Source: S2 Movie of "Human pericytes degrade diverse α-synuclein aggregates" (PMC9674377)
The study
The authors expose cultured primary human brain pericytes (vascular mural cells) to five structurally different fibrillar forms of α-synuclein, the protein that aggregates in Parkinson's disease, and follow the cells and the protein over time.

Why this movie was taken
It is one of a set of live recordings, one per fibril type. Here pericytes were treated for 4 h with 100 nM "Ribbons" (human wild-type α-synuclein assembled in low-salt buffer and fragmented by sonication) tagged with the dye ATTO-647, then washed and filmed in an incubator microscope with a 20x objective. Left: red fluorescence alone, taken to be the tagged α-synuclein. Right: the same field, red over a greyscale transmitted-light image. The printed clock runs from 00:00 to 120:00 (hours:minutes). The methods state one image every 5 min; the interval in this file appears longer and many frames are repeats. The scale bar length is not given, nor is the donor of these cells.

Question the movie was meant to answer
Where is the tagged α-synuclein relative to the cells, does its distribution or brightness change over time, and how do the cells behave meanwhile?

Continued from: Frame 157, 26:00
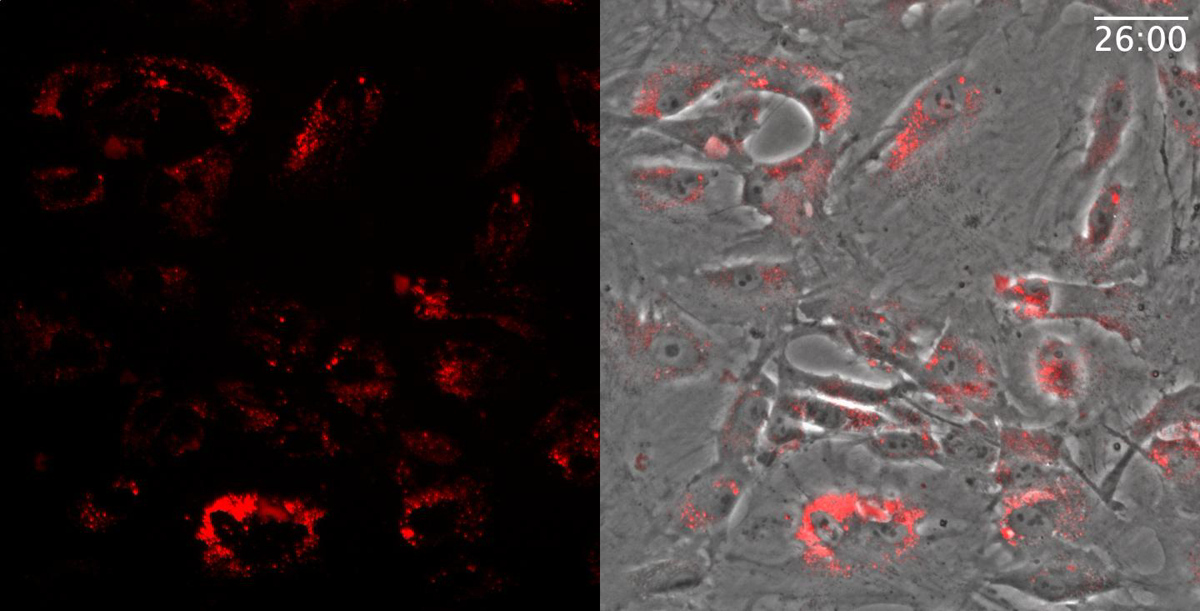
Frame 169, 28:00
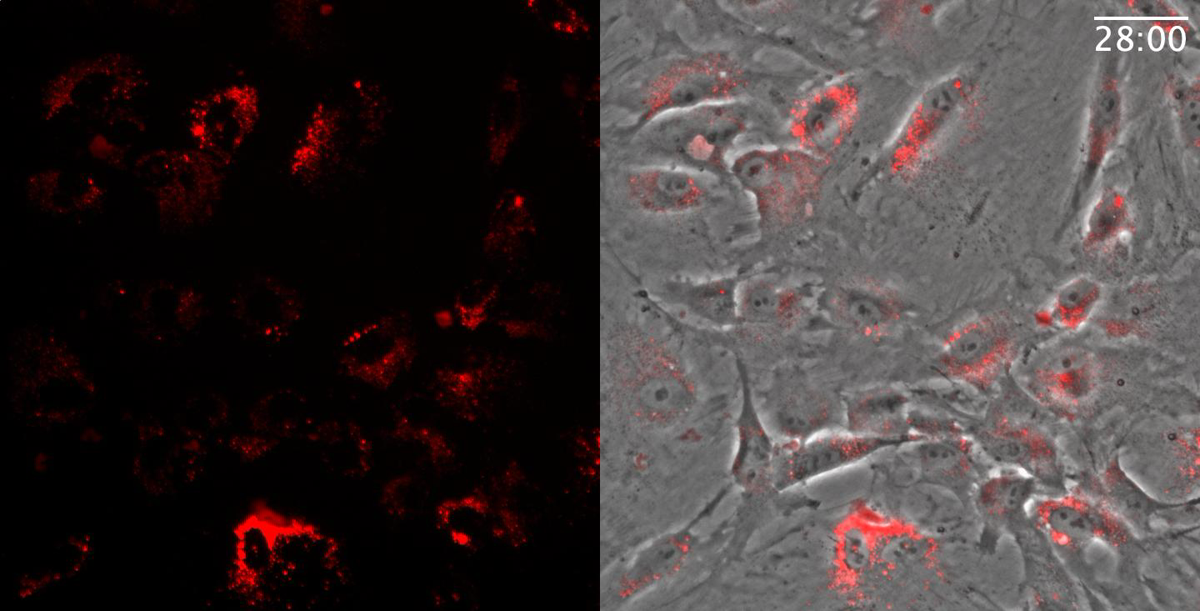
The pericytes keep sorting into separate, individually loaded cells. Near the top, lamellae shrink the round hole and close it by 27:00. The arc of grains over it proves to belong to two cells, and by 28:00 one has drawn away with a tight perinuclear ring while its neighbour keeps its own dimmer patch.

The binucleate cell's grains fill in beneath the smooth body, which now projects beyond the ring's outer edge; this weakens my wrapping interpretation and favours overlap or surface contact. The central cell shortens, and the smooth piece at its tip rounds up but moves along with it. The piece is therefore probably still attached or adherent, not left behind, and release remains unproven.

In a neighbouring cell, a clump beside the nucleus spreads into a beaded row by 27:40. The vesicles may be lined up along a microtubule track or squeezed between nucleus and cell edge. Overall clearance is still not evident.

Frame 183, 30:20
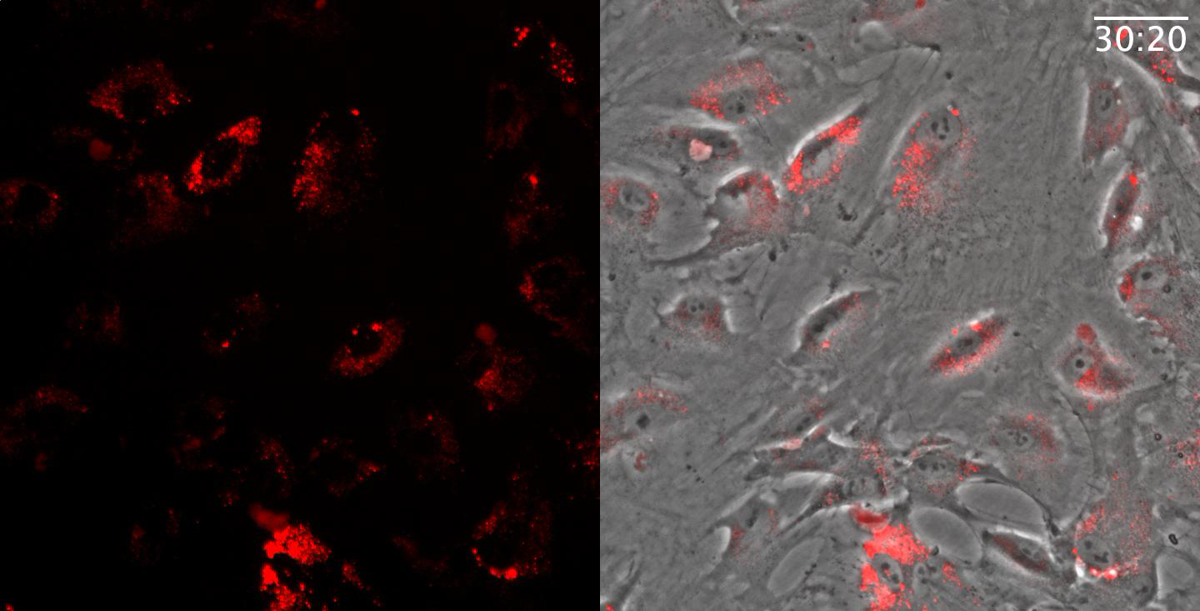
The smooth labelled piece at the central pericyte's tip separates from it, revising my view that it travels with that cell. The piece is still close beneath the cell at 28:40. As the cell withdraws toward the right margin, a gap opens, and by 30:00 the piece sits against the upper end of the loaded neighbour below. It could be a shed fragment or adherent debris; a handover is possible, but uptake is not visible. The central cell's compact label opens into an arc beside a flat neighbour by 30:20, where overlap obscures whose grains these are.

The binucleate cell contracts into a narrower, brighter mass, mostly after 28:40, while oval bare spaces open nearby. The smooth body is left projecting from its upper edge, further weakening wrapping. To its right, another loaded cell flattens, drawing its grains into an arc along its lower side.

The beaded row collapses into a few clumps as its cell narrows, so shape change probably contributes to the alignment. Overall clearance is still not evident.

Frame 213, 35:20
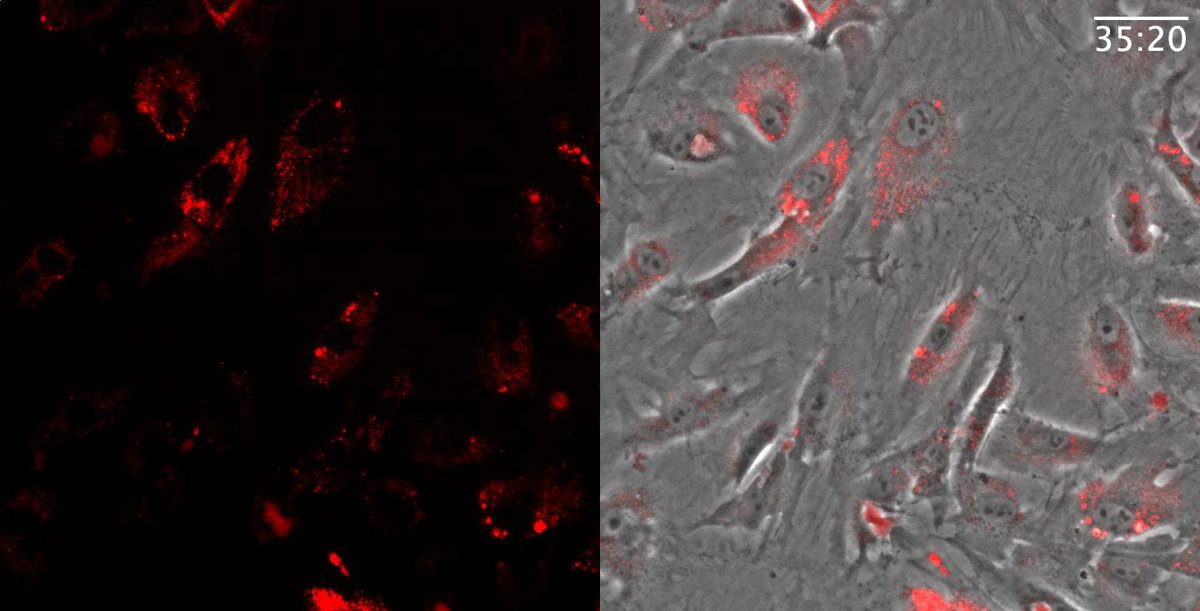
The smooth labelled piece crosses the loaded pericyte without being retained, which weakens the handover I raised. It overlaps the cell's upper end until 32:00, lies beside the nucleus by 33:40, reaches the lower edge by 34:40 and is clear of the cell at 35:20, while the cell itself moves little. Carriage on the dorsal surface by actin flow is likely; brief internalisation and expulsion cannot be excluded.

The binucleate cell crawls mostly out of view, leaving the smooth body behind, so that body was not engulfed. Small bright clumps trail it, perhaps in a retraction tail or shed. Its departure lowers the label in view without clearance.

In the cluster, a spindle-shaped cell divides. It rounds at 32:40 with label encircling it, is two adjoining cells at 33:20, and these flatten and stretch apart by 34:20. Each takes about half of the grains, so here the cargo is shared almost evenly.

In the large cell at lower right, label along one side of the nucleus resolves into fewer, larger spots, possibly through lysosome fusion or clustering. Near the top, a dimmer neighbour narrows alongside a bright cell, obscuring whose grains lie where they overlap.

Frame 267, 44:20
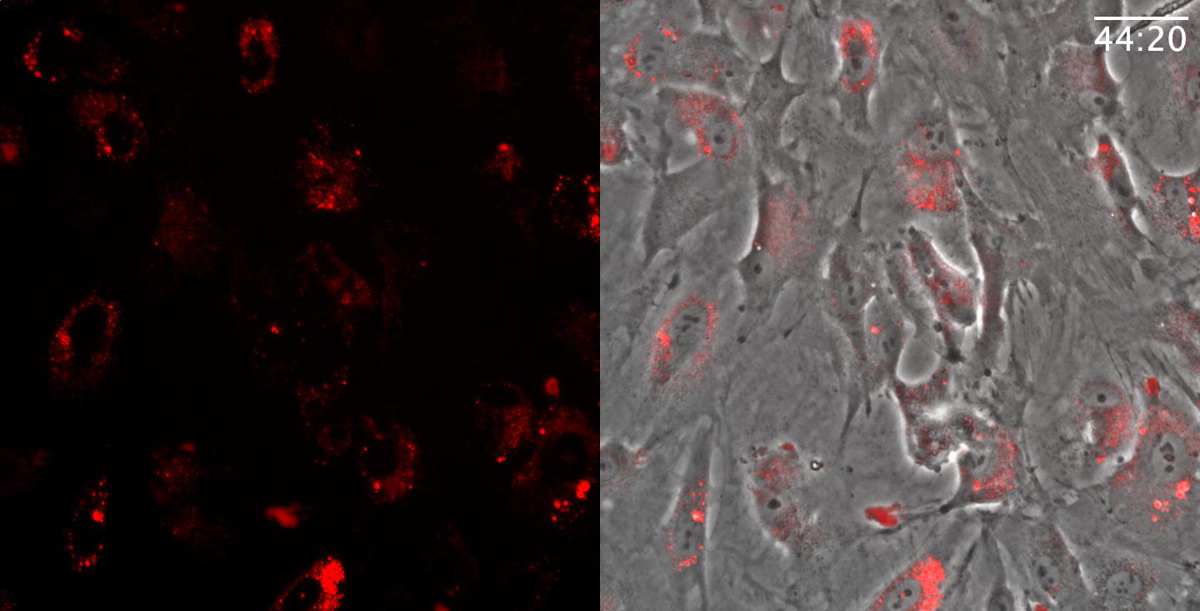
Two more pericytes in the middle of the field divide, further splitting the fibril load. A flat, lightly loaded cell contracts by 39:20, shows two dark bodies within one phase-bright outline at 39:40 and is flattening by 40:00; its few bright grains lie with the lower body. In the lower cluster, another cell rounds by 43:40 and is two cells with side-by-side nuclei by 44:00. Each carries modest grains.

Two loaded pericytes near the left resolve their overlap and keep different loads. The brighter cell shortens, packing its clumps tightly around the nucleus at 36:40, while the dimmer one is pressed along its edge. They are still entangled at 38:20, but by 40:00 they have parted and flattened. The dimmer cell holds fine, diffuse label; its partner keeps the coarse grains, now looser and fainter, more likely from spreading than degradation. Prolonged contact again gives no obvious bulk transfer.

The large cell beside them moves little, yet its broad fan of grains condenses from about 40:00 into a compact patch next to the nucleus, through vesicle transport, retraction of its lower edge, or both. Cluster cells narrow into spindles by 40:00, opening bare substrate. The bright cell at the lower edge, probably the binucleate one, moves partly back into view; the small clumps near it are no longer separate, so they were probably in an attached tail. Overall clearance remains unproven.

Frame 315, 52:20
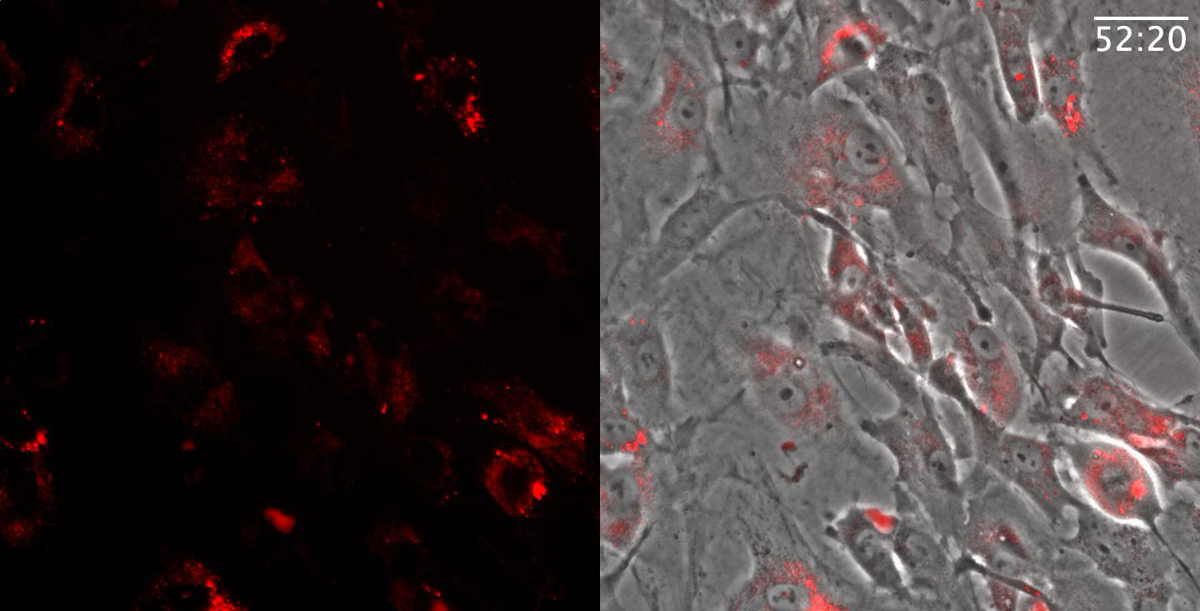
A lightly loaded pericyte divides, and its two daughters inherit different cargo. A cell with fine grains and one bright clump rounds by 49:20, is a phase-bright dumbbell with a dark band, probably chromatin, in each half at 49:40, and is two bodies at 50:00. The upper daughter takes the whole bright clump and about two thirds of the total label. It stretches into a spindle by 50:40 and settles beside the coarse-spotted cell near the right margin. Its sister stays small and rounded until about 51:00. A large vesicle cluster may thus pass undivided to one daughter.

Below, a cell recognisable by its single large nucleolus narrows by 45:40, compressing its one-sided grains into a bright wedge; as it flattens, they loosen and dim by 52:20. The large loaded cell beside it does the reverse, contracting after 51:00 so that its spread grains become a compact ring. Such reversible changes fit thickness and vesicle crowding, not uptake or degradation. Near the top, a perinuclear ring collapses into a cap by 49:40, then reopens as an arc.

The smooth body left near the lower edge barely moves as a cell slides beneath or beside it, so it is probably adherent debris. Overall clearance remains unproven.

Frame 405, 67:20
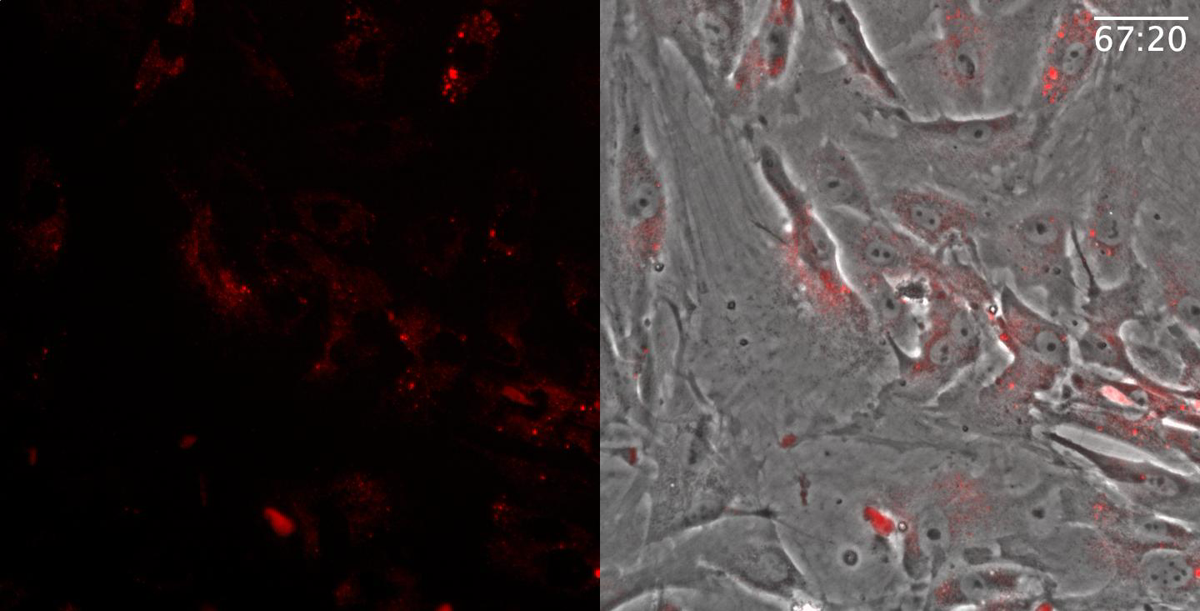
The label in view falls by about a third, most steeply between 52:40 and 57:20. Total label had already slipped after its peak near 23 h, partly when the binucleate cell left. Now the large loaded cell rounds at 52:40, elongates and leaves the field by 53:40, taking its bright clusters with it. The smooth adherent body near the lower edge keeps its brightness without saturating. Illumination and focus are therefore unlikely causes, and so is bleaching if it carries the same dye.

Division continues: beside the smooth body, an almost unlabelled cell is a sphere at 53:20 and two cells at 53:40, and a loaded cell in the middle cluster becomes a dumbbell at 58:40. By contrast, the multinucleolar cell, which does not visibly divide, shows no clear loss: its grains become finer and more dispersed while its summed label stays in the earlier range. Departure and dilution thus explain much of the decline, although lysosomal degradation may contribute.

Near the top, one cell still carries bright cargo in fewer, rounder spots, perhaps enlarged or fused lysosomes. A second cell with one large nucleolus, distinct from the wedge-loaded one, crawls to the smooth body with a dispersed, faint load. Above it, the multinucleolar cell narrows into a spindle by 67:20, its grains trailing along one side.

Lamellae close the large gap at the right by 57:20. Later, a broad, nearly label-free sheet on the left shows parallel striations, probably stress fibres.

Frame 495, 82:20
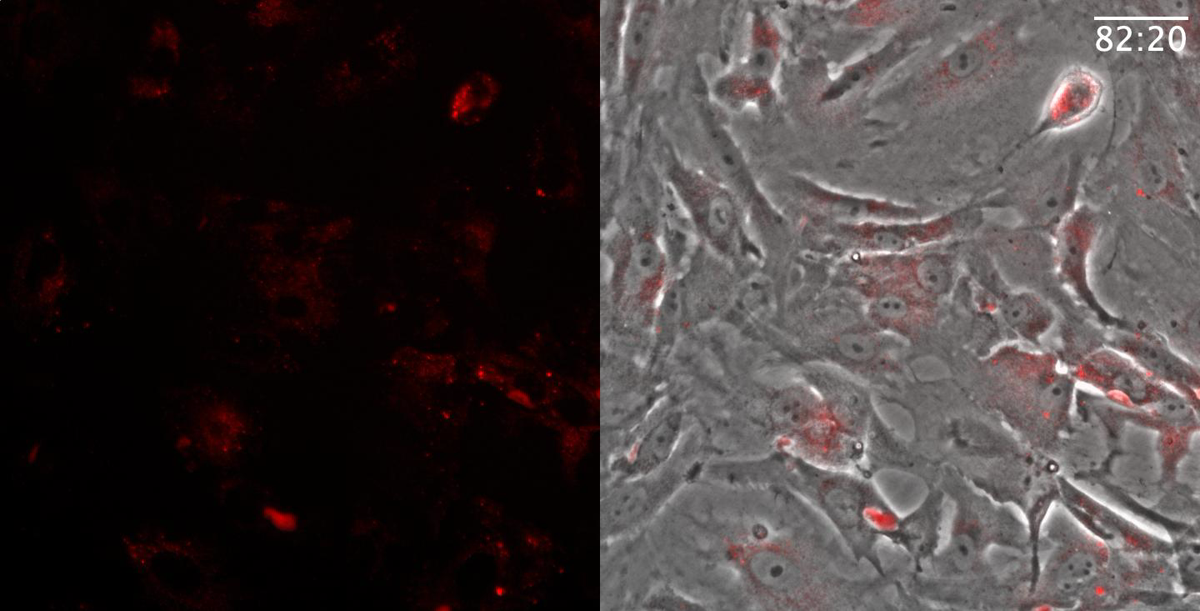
The pericytes retain a faint fibril load while they migrate and reshape, so the decline slows rather than running to completion. Most cells keep fine perinuclear grains at 82:20, consistent with slow or incomplete lysosomal processing, although dye persistence does not show intact fibrils.

The cell with one large nucleolus crawls across or beneath the smooth adherent piece and away on its far side by 77:20, leaving it behind. This supports debris that the cell does not engulf. The multinucleolar cell relaxes from its spindle and packs its grains beside the nucleus by 74:40. It then moves toward that piece, its label loosening at 80:00 and gathering again by 82:20.

Near the top, the cell with large spots spreads them around its nucleus by 74:40. After 80:00 what is probably the same cell contracts into a phase-bright, tailed body with crowded label; contraction, mitotic entry and stress remain possible. In the cluster, another loaded cell narrows by 77:20, then fans out, dispersing its grains. Neither local brightening requires new uptake.

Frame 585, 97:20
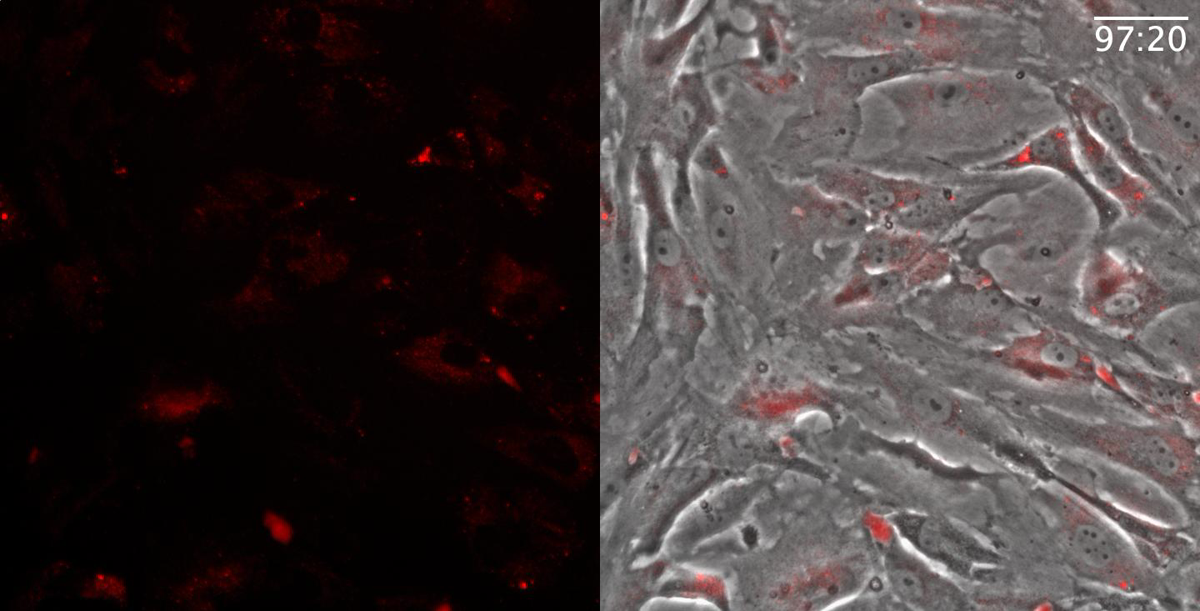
The pericytes hold a faint residual fibril load as they crowd into a nearly continuous sheet, with many lower cells now stretched in parallel, probably through contact and shared tension. The load shows no clear further fall, in keeping with slow or stalled processing.

The phase-bright, tailed cell was in mitosis, and it shares its cargo unequally. At 82:40 it has become two elongated daughters joined end to end, which separate by 83:20. Total label is split almost evenly, but nearly all of the coarse bright spots go to one daughter and only fine grains to the other. The clustered spots lay at one end of the rounded mother, so chance position is the simplest reason, though in human neural stem cells lysosomes can be inherited asymmetrically (PMC8836802). The spotted daughter becomes a spindle by 87:20, strings its spots along one side, then pulls into a triangular form by 97:20. The large spots persist, so these are probably stable, poorly degraded lysosomal stores.

In the left centre, a lightly loaded cell also divides: it is a sphere at 90:00, two bodies at 90:20 and two cells pressed side by side at 90:40, each with a few grains. Below it, the multinucleolar cell's patch packs into a dense band, again crowding rather than uptake. The smooth adherent body stays in place and bright.

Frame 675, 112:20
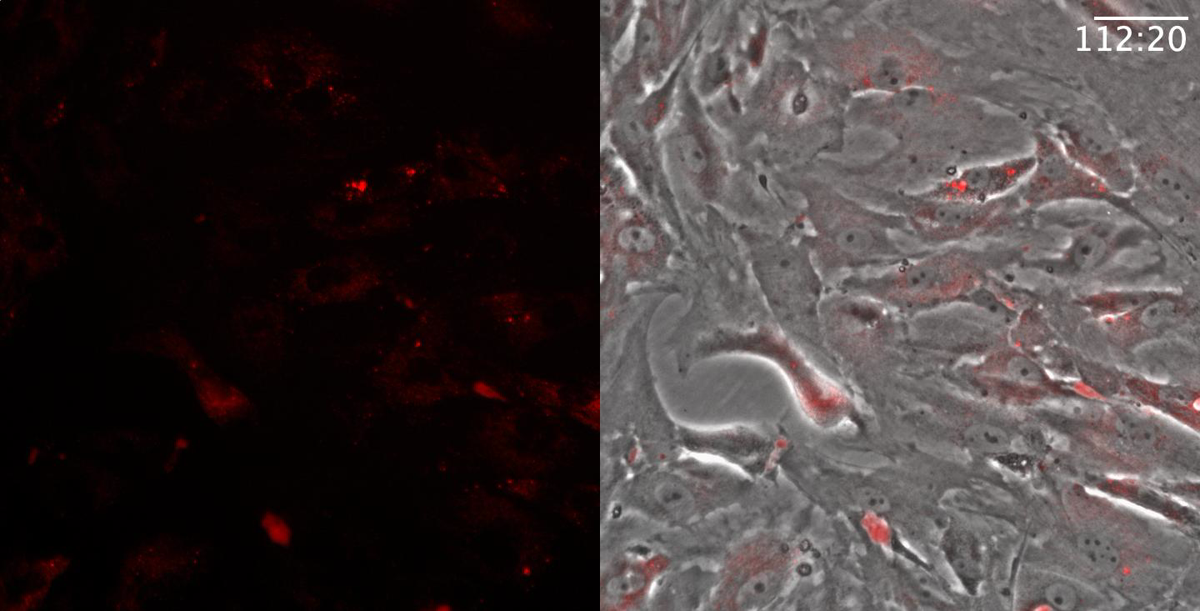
The crowded pericyte sheet gives way under its own tension and then begins to repair. The multinucleolar cell first relaxes, its dense band opening by 102:20 into grains beneath the nucleus. Between 107:20 and 110:00 a large bare gap opens beside it, and the cell is drawn into a narrow strip along the edge, its label crowded at one end. The smooth, curved edge suits actomyosin pulling between remaining adhesions; local retraction is more likely than death, as no rounded or fragmenting cell is visible there. By 112:20 the gap is smaller and kidney-shaped, probably through lamellar spreading, and the strip stays loaded.

Near the top, the coarse-spotted cell narrows by 104:40, strings its spots into a row, then groups them at one end by 110:00. The spots survive these changes, supporting stable, poorly degraded stores, though dye alone cannot prove intact fibrils. The smooth adherent piece stays put, and elsewhere the faint residual load shows no clear further fall.

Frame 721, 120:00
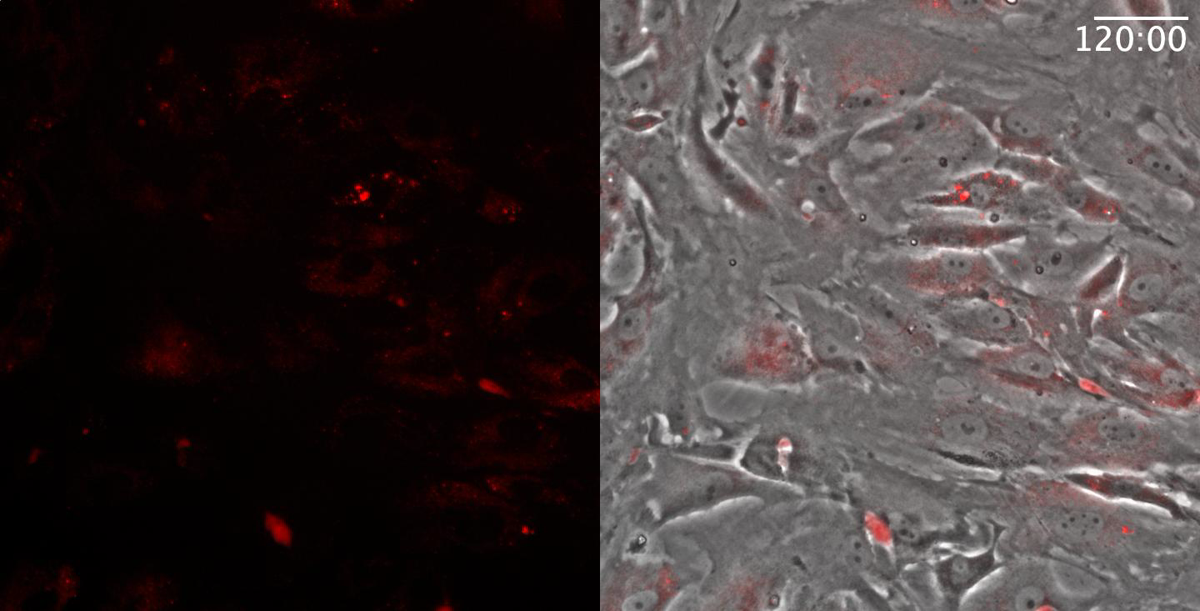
The pericytes recover from the tear by respreading, and at five days they still hold a faint fibril-dye load. The strip-like multinucleolar cell widens by 113:40, re-exposing its nucleus, with grains on either side. It withdraws its long tail after 114:40 and settles by 117:20 as a broad cell with a diffuse patch over and around its nucleus. This recovery confirms that it was contracted, not dying, and that its bright end reflected crowded vesicles. Its spreading and neighbouring lamellae shrink the gap to a small oval, most quickly before 116:00; closure is incomplete at 120:00. Below it, other cells pull apart into thin bridges by 118:40, so tension still opens the sheet locally.

The coarse-spotted cell broadens by 116:00, and its spots, grouped at one end, spread around its nucleus. They remain bright at 120:00, probably as long-lived lysosomal stores. Overall, label in view ends about 60% below its peak near one day, while single cells clearly retain cargo. The smooth adherent body is nearly as bright at the end as at two days, which argues against bleaching as the main cause if it carries the same dye. The film still cannot separate degradation from dilution by division or cell departure, or establish that the remaining fibrils are intact.

